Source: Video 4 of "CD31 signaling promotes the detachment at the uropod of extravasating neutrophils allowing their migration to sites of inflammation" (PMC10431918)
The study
The authors ask what the receptor CD31 (Pecam1) does in neutrophils as they leave blood vessels and move through tissue, using proteomics, cell imaging and live imaging in mice.

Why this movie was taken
It belongs to an intravital two-photon experiment comparing ears given the inflammatory cytokine IL-1β with or without a CD31 agonist peptide (P8RI). This file is captioned as agonist-treated, about 3 h after intradermal IL-1β in the ear pinna of an anaesthetised Lyz2-GFP mouse; Video 5 is captioned without agonist. The text and legend do not separately confirm which is which, and they describe the agonist timing differently. Green: GFP+ myelomonocytic cells, the brightest mostly neutrophils. Blue: collagen fibres (second harmonic generation). The faint grey-white signal and the dark round areas are not identified. Single panel, 508 × 508 pixels. The printed clock runs from 0 to about 17 min 41 s; 96 frames, about 32 distinct, so many repeat. Scale bar 100 µm.

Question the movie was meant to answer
How do GFP+ cells behave in the ear tissue under this treatment (shape, speed and paths)?

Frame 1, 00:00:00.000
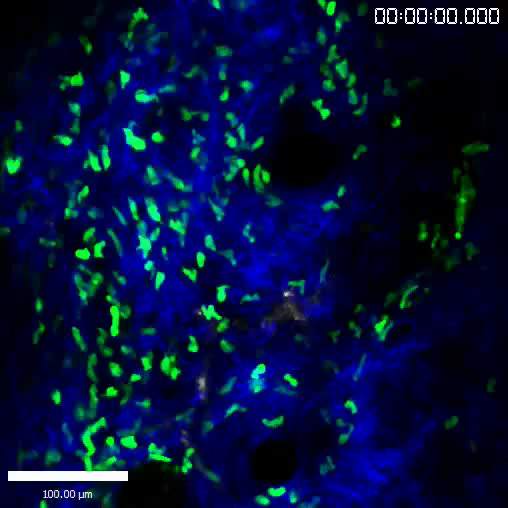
Neutrophils have already accumulated in this inflamed ear dermis: about 3 h after IL-1β, well over a hundred Lyz2-GFP+ cells lie among the collagen, densest on one side of the field. In other work, IL-1β makes endothelium display selectins and ICAM-1 and makes local cells release chemokines, so neutrophils roll, arrest, cross the vessel wall and crawl through the matrix. They crawl by pushing out an actin-rich front while myosin contracts the rear, which requires repeated attachment and release.

CD31 carries inhibitory motifs that recruit SHP phosphatases. The agonist P8RI is thought to sustain that signalling, so the experiment asks whether it changes how the cells shape themselves, adhere and travel; the caption places this ear in the treated group.

The cells vary in form: some are compact, about 10–15 µm, while others are stretched to 25 µm or more, bent or lobed, as expected of polarised or protruding amoeboid cells. One still cannot show which are moving. Files of cells, including a curved one in the collagen-poor region, may follow vessels or matrix gaps, but no vessel marker is identified, so which cells have left the blood is uncertain. The round collagen-free areas are probably hair follicles. Dimmer GFP+ cells could be monocytes, macrophages or deeper neutrophils.

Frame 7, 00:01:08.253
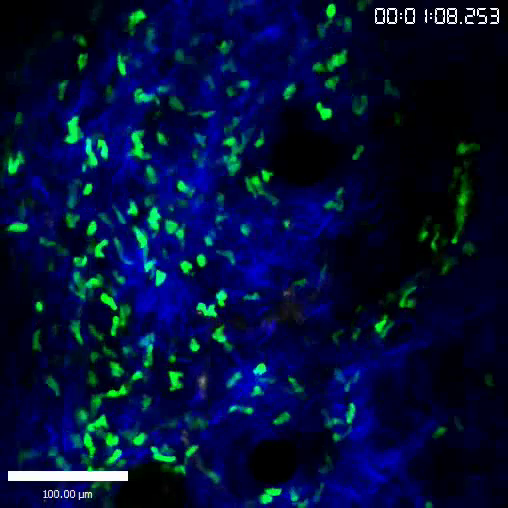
Many neutrophils are reshaping and crawling short distances, while collagen and the probable follicles stay put, so this is cell movement rather than tissue drift. One rod-shaped GFP+ profile in the dense region lengthens and bends by 34 s, then resolves by 68 s into two bodies. These are most likely two touching cells pulling apart, since mature neutrophils do not divide; the leading one has moved roughly 8 µm, or about 7 µm/min. Nearby, an angular cell draws in its point and rounds up as it shifts about 6 µm, consistent with front protrusion followed by rear retraction.

Other cells reshape without travelling: a lobed cell rearranges its protrusions almost in place, probably because it is still anchored or probing the matrix. The curved file in the collagen-poor region barely changes, which argues against free-flowing blood cells but fits adherent or resident ones. Cells that seem to appear or vanish may be changing depth, and 34 s gaps make some identities uncertain. Without the untreated ear, none of this can yet be credited to P8RI.

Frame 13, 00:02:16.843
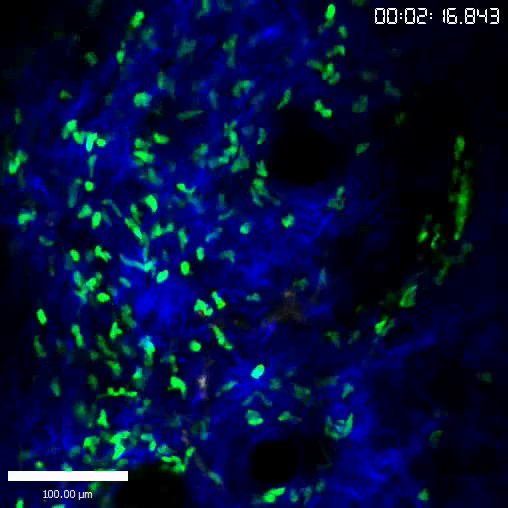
The neutrophils keep cycling between stretched and compact forms while covering little ground, as expected of amoeboid cells alternating front protrusion with rear contraction. In the dense region, a rod-shaped cell shortens to a wedge by 1:42 and is rounded by 2:16, having shifted about 6 µm; a nearby compact cell does the reverse, lengthening and advancing about 8 µm (7 µm/min). A pointed cell between them and the follicles rounds up almost in place, so contraction does not always produce travel. These steps have no common direction, giving no sign of a shared chemoattractant gradient over this minute.

The lobed cell, already W-shaped at 1:08, meets its neighbour by 1:42 and is apart from it again by 2:16, drawing in one arm as it does so. Its lobes were there before the contact, which favours a single anchored or probing cell, though overlap in depth could still hide a second. A thin GFP+ process reorients toward a neighbouring cell, perhaps threading between fibres. The curved file largely holds its place, again favouring adherent or resident cells.

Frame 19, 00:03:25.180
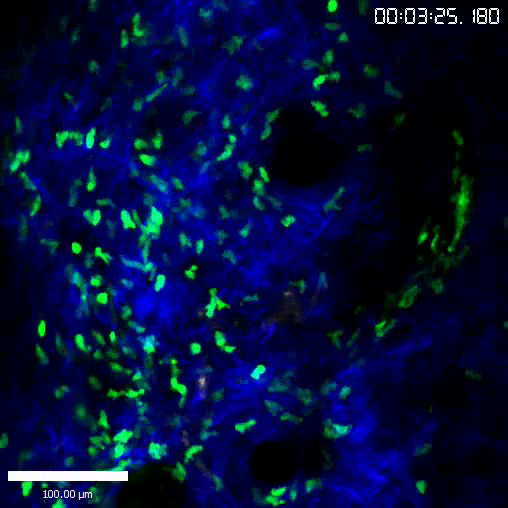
The neutrophils remain motile but unequal: some advance while close neighbours hold still, suggesting that adhesion and confinement differ cell by cell. At the sparse edge of the dense region, an elongated cell shifts about 3 µm, then 6–7 µm, in successive half-minutes (about 8 µm/min overall), as expected if protrusion, contraction and rear release are intermittent. Beside the lower probable follicle, a compact cell stretches and shifts about 10 µm, while a compact cell between it and the dense region barely moves.

Two neighbours, probably the pair that separated earlier, touch again by 2:51 and form a branched outline by 3:25. Another cell in the dense region lengthens by 2:51, then blends into a broad clump. These contacts could reflect crowding in shared matrix gaps or local attraction between cells; overlap in depth could also mimic them, and no sustained swarm is evident. A thin, branched GFP+ profile keeps its form nearby, suggesting an anchored cell or cells. The curved file again largely stays put.

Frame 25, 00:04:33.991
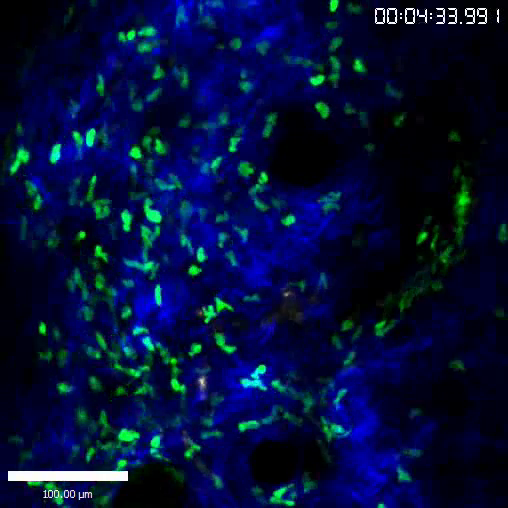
The neutrophils continue to crawl in short, unsynchronised steps, and their contacts prove brief. In the dense region, a compact cell about 14 µm long narrows and stretches to roughly 20 µm by 3:59, then shortens slightly by 4:33 after shifting about 11 µm (near 10 µm/min), as expected when the rear catches up with an extended front.

The broad clump loosens, leaving one bright, bent cell beside dimmer ones, which favours temporary crowding or overlap over stable clustering. The branched pair becomes a triangular cell beside a lobed one; the lobed cell reshapes several protrusions with little travel, probably probing without settling on a single front.

Around the lower follicle, the flank away from the dense region gains a band of dim, branching GFP+ profiles, and its mean signal rises about 1.7-fold since 3:25. Cells could be entering there, but the collagen pattern also changes abruptly at 4:33 without sliding sideways, so a shift in imaged depth could expose cells already present. The same shift could explain why several compact cells elsewhere dim or shrink. The thin T-shaped profile and curved file remain largely in place.

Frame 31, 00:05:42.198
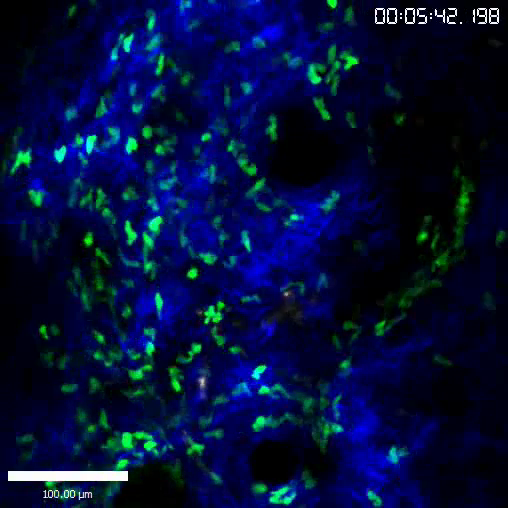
Neutrophils keep forming and breaking contacts as they crawl, still without a shared direction. The triangular and lobed neighbours meet again by 5:08 and form a compact, many-lobed rosette by 5:42. In the dense region, a bright cell moves roughly 10 µm, mostly in the first half-minute, and abuts the stem of the thin T-shaped profile. Another becomes heart-shaped, perhaps extending two competing fronts, while a round cell barely moves.

Beside the upper follicle, compact cells lengthen into a chain along its margin, probably guided by matrix gaps there. Just above the follicle, one cell curls and another stretches toward a central cell; either local attraction or crowding could explain this.

The lower follicle goes on gaining GFP+ profiles: its far flank brightens further, and bright cells lie side by side along the adjoining margin. Nearer the dense region, the branched outline separates into a bright compact cell and dimmer bodies, so it was probably touching cells rather than one protruding cell. Collagen texture changes less than in the half-minute before 4:33, so depth shift is a weaker explanation here, though it remains possible. The curved file stays put, but its limb nearer the lower follicle has dimmed.

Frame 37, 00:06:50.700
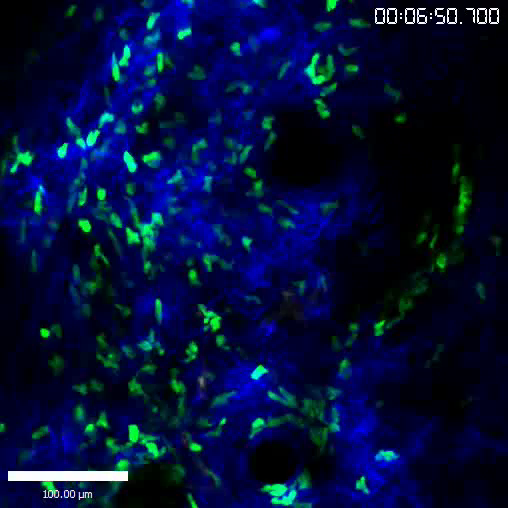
The neutrophils still crawl as individuals, but GFP+ cells now crowd parts of both follicles. At the lower follicle, bright profiles pack into a cluster along the margin facing away from the dense region, and the bright area there grows about 1.5-fold between 5:42 and 6:50. A follicle-associated cue could hold cells there; however, collagen changes abruptly at 6:50, so part of the gain could be cells coming into the imaged depth.

Just above the upper follicle, several cells draw together by 6:16 and form an open ring about 20–25 µm across by 6:50, while others stay outside. They could be responding to a shared local cue, perhaps from a damaged cell or another neutrophil, but crowding around an unlabelled structure would look similar. The many-lobed rosette also holds together, shifts about 4–6 µm and extends a process to one side, so it can reshape without dispersing.

Elsewhere, a bright cell in the dense region elongates and advances about 14 µm (12 µm/min), whereas the heart-shaped cell becomes compact almost in place, consistent with losing one of two fronts. The chain beside the upper follicle breaks into separate, dimmer cells, so any matrix guidance there was temporary. The curved file persists.

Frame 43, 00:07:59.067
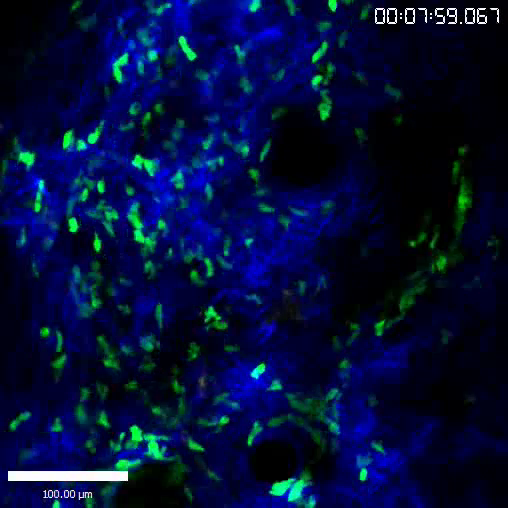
The neutrophils keep crawling in short steps, and the ring above the upper follicle proves temporary. By 7:24 it has opened, and by 7:59 its site holds a loose file of separate, partly elongated cells. Any shared attractant was therefore weak or brief, and crowding or a matrix boundary now seems at least as likely. The rosette does persist, rearranging its lobes nearly in place, so contacts vary in lifetime, perhaps through differing adhesion or a local cue.

In the dense region, a compact cell becomes two-lobed by 7:24, then compact again about 10 µm away (9 µm/min). It could be squeezing through a narrow gap, its rear following the front, though two overlapping cells could look similar. Nearby, an elongated neutrophil shortens as it moves into contact with a neighbour. The broad clump alongside loosens further, while a slender cell below it hardly moves. The curved file still persists, so motile and stationary cells continue to coexist.

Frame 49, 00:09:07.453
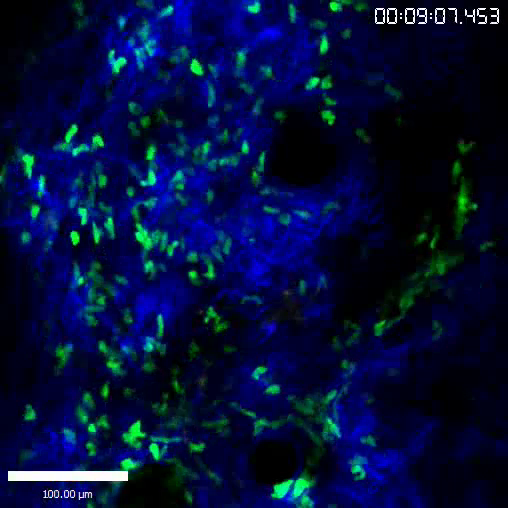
Neutrophils are still crawling by front extension and rear retraction, and one shows the cycle clearly. The rod-shaped cell near the upper edge of the dense region moves along its own long axis, shortening from about 24 to 14 µm. Its centre shifts roughly 12 µm by 8:33 and 6 µm more by 9:07 (about 16 µm/min), so its rear travels farther than its front, as expected if contraction pulls the rear in.

Contacts remain variable. A two-lobed profile in the dense region lengthens, then resolves into two bodies about 20 µm apart, probably touching cells separating; this makes overlap a stronger explanation for such shapes than squeezing. The clump beside the lower-left collagen-free area likewise loosens into a star-shaped cell and a compact one. The rosette persists, curling into a hook and then dimming.

At the lower follicle, the bright cluster on the margin keeps its size while the neighbouring flank brightens by about a third. Collagen around the follicle fades at the same time, so a depth shift could contribute. The curved file persists.

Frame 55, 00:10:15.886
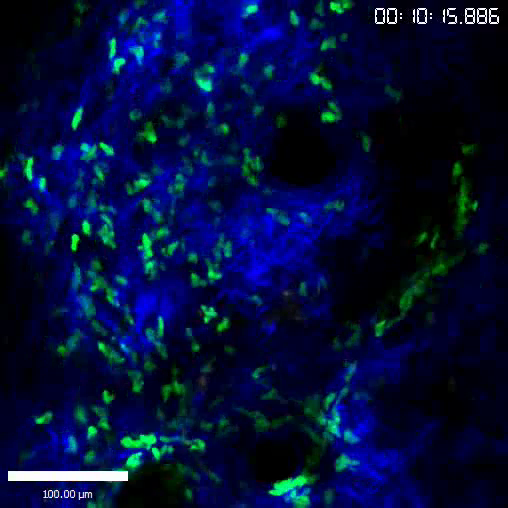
Neutrophils keep crawling individually, and the rosette, their longest-lived contact, finally loosens. It is still branched at 9:41, but by 10:15 it has resolved into a lobed cell and a separate oval one about 15 µm apart, so it probably held at least two cells, and their adhesion was reversible.

In the dense region, an elongated cell glides about 14 µm along its long axis (12 µm/min) while keeping its shape, suggesting that front protrusion and rear retraction are nearly balanced. Nearby, two linked cells separate: one probably advances about 17 µm, while the other bunches, then stretches obliquely in a different direction. Divergence from a shared starting point again argues against a common guidance cue.

Contacts also form: the rod-shaped cell tracked earlier continues forward into a cup-shaped group, and cells bunch beside the upper follicle. Fading above the lower follicle and altered collagen texture suggest another slight depth shift. The curved file persists.

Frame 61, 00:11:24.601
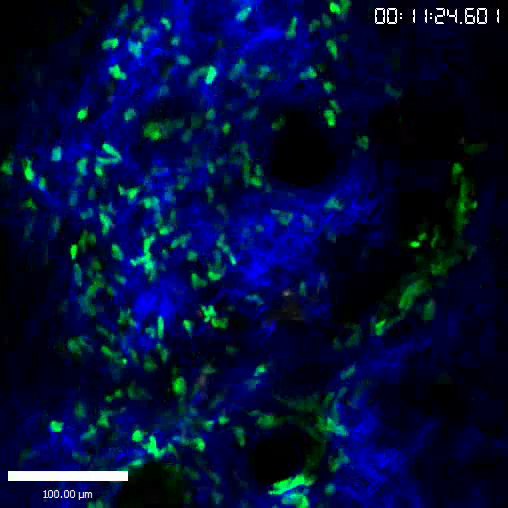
The neutrophils keep alternating between spreading and contracting, and some of them rejoin recent partners. The lobed cell stretches into a jagged rod toward its oval neighbour by 10:50, then gathers back into a star touching it by 11:24. The loosening I described at 10:15 was therefore only temporary; repeated adhesion, local attraction or confinement in one matrix pocket could each explain the reunion.

Travel and contraction remain separable. At the outer edge of the dense region, an elongated cell shortens from about 19 to 10 µm and shifts only 5 µm, while a three-armed profile nearer the lower-left collagen-free area becomes a compact oval almost in place. Between them and the tissue edge, another cell advances about 12 µm in two similar steps (roughly 10 µm/min).

The bright clump beside that collagen-free area arches, then splits into separate bodies, whereas a file in the dense region becomes branched, probably through crowding. The curved file keeps its course but thickens along the limb nearer the lower follicle, where GFP+ area grows about 1.4-fold; cells may be collecting beside a vessel there, though depth drift could also bring them into view. A cell beside the file appears to round up and shift about 8 µm.

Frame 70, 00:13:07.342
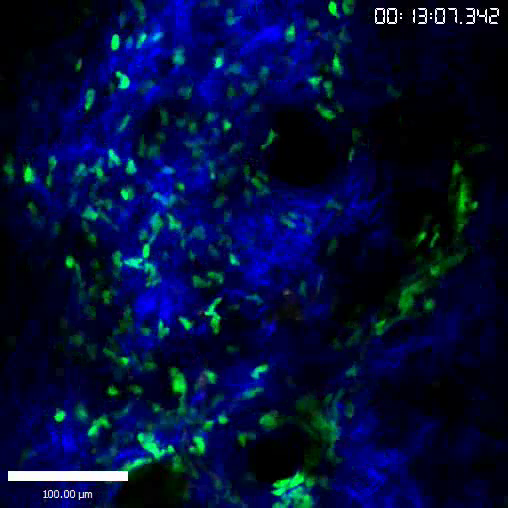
Neutrophils continue their short crawling cycles, and boundaries seem to shape some of their stretching. At the outer edge of the lower dense region, an angular cell lengthens and shifts about 6 µm by 11:59, then rounds up and nearly stalls, as expected when contraction ends a step without a new front taking over. Another cell nearby rounds, stretches, then rounds again over 10 µm (6 µm/min).

At the upper follicle's margin, cells lie slender along the edge, and one shifts roughly 10 µm there; the boundary could guide them locally. Compact cells beside the curved file also stretch into narrow streaks by 12:33, while the file itself holds.

The reunited star and oval cells stay in contact: the oval swings around its partner, which extends a long thin process by 13:07. Contact therefore does not prevent protrusion. The branched group in the dense region persists too, whereas a long profile above the lower-left collagen-free area resolves into two bodies, probably cells aligned end to end.

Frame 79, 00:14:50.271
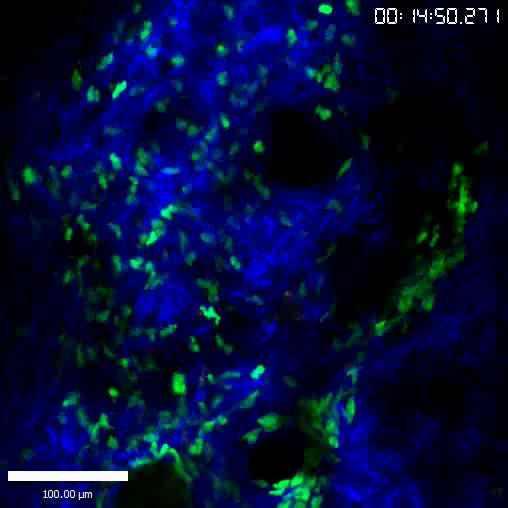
Neutrophils keep crawling, and the star–oval pair separates again while its partners behave differently. The star pulls in its long process by 13:41 and reworks four short arms almost in place, as expected of a cell without one dominant front. The oval moves about 13 µm away by 14:50 (7–8 µm/min). A neighbouring wedge-shaped cell travels about 19 µm (11 µm/min) nearly parallel to it, while a cell beside that hardly moves, so tissue drift cannot explain this. The shared direction could reflect a matrix gap or local cue; two cells are too few to show chemotaxis.

At the upper follicle, one slender cell glides about 11 µm along the margin as it lengthens, strengthening the case for edge guidance. On the opposite margin, another rounds up while shifting about 12 µm. Cells just above the follicle also bunch together, near the former ring, although GFP+ signal around this follicle as a whole falls. At the lower follicle it rises, mainly on the flank away from the dense region. Collagen changes abruptly at 13:41, so depth shift could contribute to both.

Near the lower-left collagen-free area, a bright cell stays put as the thin stem beneath it first brightens, then fades, through reshaping or depth change. The curved file persists.

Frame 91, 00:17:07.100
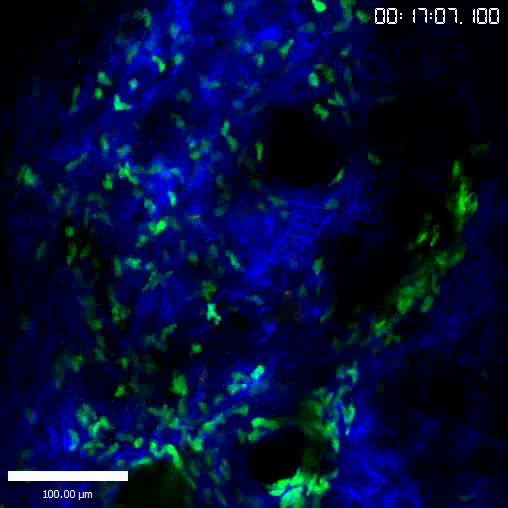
Neutrophils continue to reshape more readily than they travel, and follicle edges again seem to orient some of them. Beside the upper follicle, a round cell stretches into a rod along the margin by 15:58 and stays there, so an edge can align a cell without carrying it far. Above the follicle, the recent bunch loosens into separate cells, another reversible gathering.

The lower follicle behaves differently: its marginal cluster widens, with bright area up about 30% since 14:50, and more cells lie along both neighbouring flanks. Collagen texture is steadier now than in most earlier intervals, so depth shift alone explains this gain less well, and local arrival or retention becomes more likely. Dimmer cells also collect beside a stationary bright cell above this follicle, and others crowd the lower-left tissue.

The star cell lines up with its dim neighbour by 15:58, then redraws several short arms almost in place, probably because it is anchored or its competing fronts cancel. The bright cell nearer the lower-left collagen-free area turns from blocky to lobed but also stays put. By contrast, a rod-shaped cell near the upper edge of the dense region becomes angular and moves about 12 µm, mostly in the last minute. The curved file persists.

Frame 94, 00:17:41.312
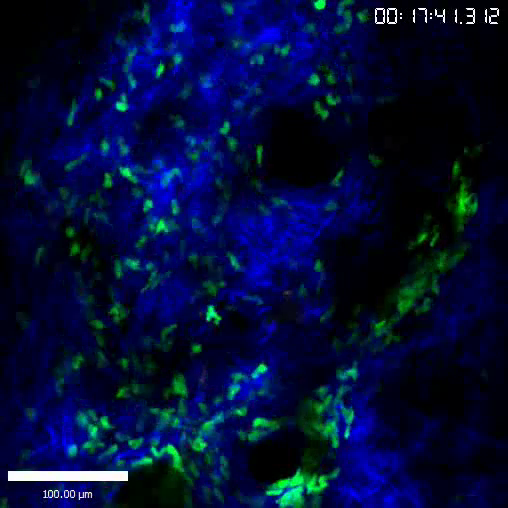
Neutrophils end the recording as they have spent it, reshaping constantly and mostly taking short, uncoordinated steps. In the dense region, a triangular cell draws in its corners and becomes compact almost in place, while the star cell changes from blocky to three-armed without leaving its site, so its actin machinery is active but no single front wins. An elongated profile outside the upper follicle resolves into two bodies, probably touching cells separating. By contrast, a slender cell at the outer edge of the dense region appears to glide 11–13 µm along its long axis (roughly 20 µm/min), the fastest step I have noted, if it is the same cell.

The rod at the follicle margin and the curved file hold. Over nearly 18 minutes, then, these neutrophils remain motile with reversible contacts, yet their distribution has changed: mean GFP+ signal around the lower follicle is about three times its starting level, while the dense region has lost about half. Slow net redistribution could produce this despite undirected-looking steps, though depth drift may account for part of it. Whether P8RI promotes, limits or leaves unchanged this behaviour requires cell tracking against the untreated ear, particularly since the treatment label remains unconfirmed.

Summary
Neutrophils recruited by IL-1β crawl through dermal collagen by extending an actin-driven front and contracting the rear, a mechanism known from other work. Here, Lyz2-GFP+ cells, mostly neutrophils among the brightest, already fill the tissue at 0:00, densest on one side. Throughout, they alternate between stretched and compact forms, taking short, unsynchronised steps. One rod-shaped cell shows rear retraction clearly at 7:59–9:07. Contacts form and dissolve: a ring at 6:50 has opened by 7:24, while a rosette forms by 5:42, loosens by 10:15 and rejoins by 11:24.

The population also shifts. Mean GFP+ signal around the lower probable follicle rises about threefold, from some 10 resolved cells to about 20, with a bright marginal cluster from 6:50. Around the upper follicle and in the dense region it falls by about half. Collagen changes abruptly at 4:33, 6:50 and 13:41, so imaged depth drifts; but the lower follicle gains another 40% from 13:41 to 17:41, while collagen is steadier. Drift alone is therefore an incomplete explanation.

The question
The movie answers it partly. GFP+ cells are compact, rod-shaped or multi-armed and change form within half a minute. Automated linking of the brighter cells gives a median step of about 3 µm/min, with the fastest tenth above 11; the conspicuous movers described here reach 6–16 µm/min, with one uncertain step near 20. Paths are short: in 2.3 minutes a tracked cell typically ends 5–6 µm from its start, sometimes after following a follicle edge (14:50), while some cells stay put. Cells near the lower follicle show only a slight inward bias. In the companion ear captioned as untreated, bright cells end about 11–12 µm away over the same time, along straighter paths. This would fit shorter-range movement with P8RI, but it is one ear each, with different cell density and tissue and unconfirmed labels, so the difference cannot be credited to the peptide.

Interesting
1. GFP+ cells gather around the lower follicle but not the upper one. That follicle might release chemokines or offer a retentive niche; in contact dermatitis, neutrophils migrate toward hair follicles and cluster there within 3 h (PMC11971313). GFP+ signal also rises beside the companion ear's probable follicle, so this need not depend on P8RI. The local gain is clear; recruitment is only moderately likely, because depth drift could expose cells already there. Drift-corrected 3D tracking with a follicle marker, then chemokine blockade, would test this.

2. The curved file keeps its course, but its limb nearer the lower follicle thickens between 9:07 and 11:24 and stays broad. In the study's 1 h movie, GFP+ cells line a post-capillary venule as a similar file in a collagen-poor strip, so this may be a perivascular site where cells exit or linger, though I am unsure. Labelling endothelium and pericytes, with an intravascular antibody, would separate cells inside vessels from those outside.

3. A multi-armed profile occupies nearly the same site from 0:00 to 17:41, beside a faint unidentified signal. It could be a neutrophil with competing fronts, one probing debris, or a resident macrophage. Persistence at the site is fairly sure; its being a single cell is not, since neighbours join it repeatedly. Ly6G and macrophage labelling, with faster 3D imaging, would distinguish these.

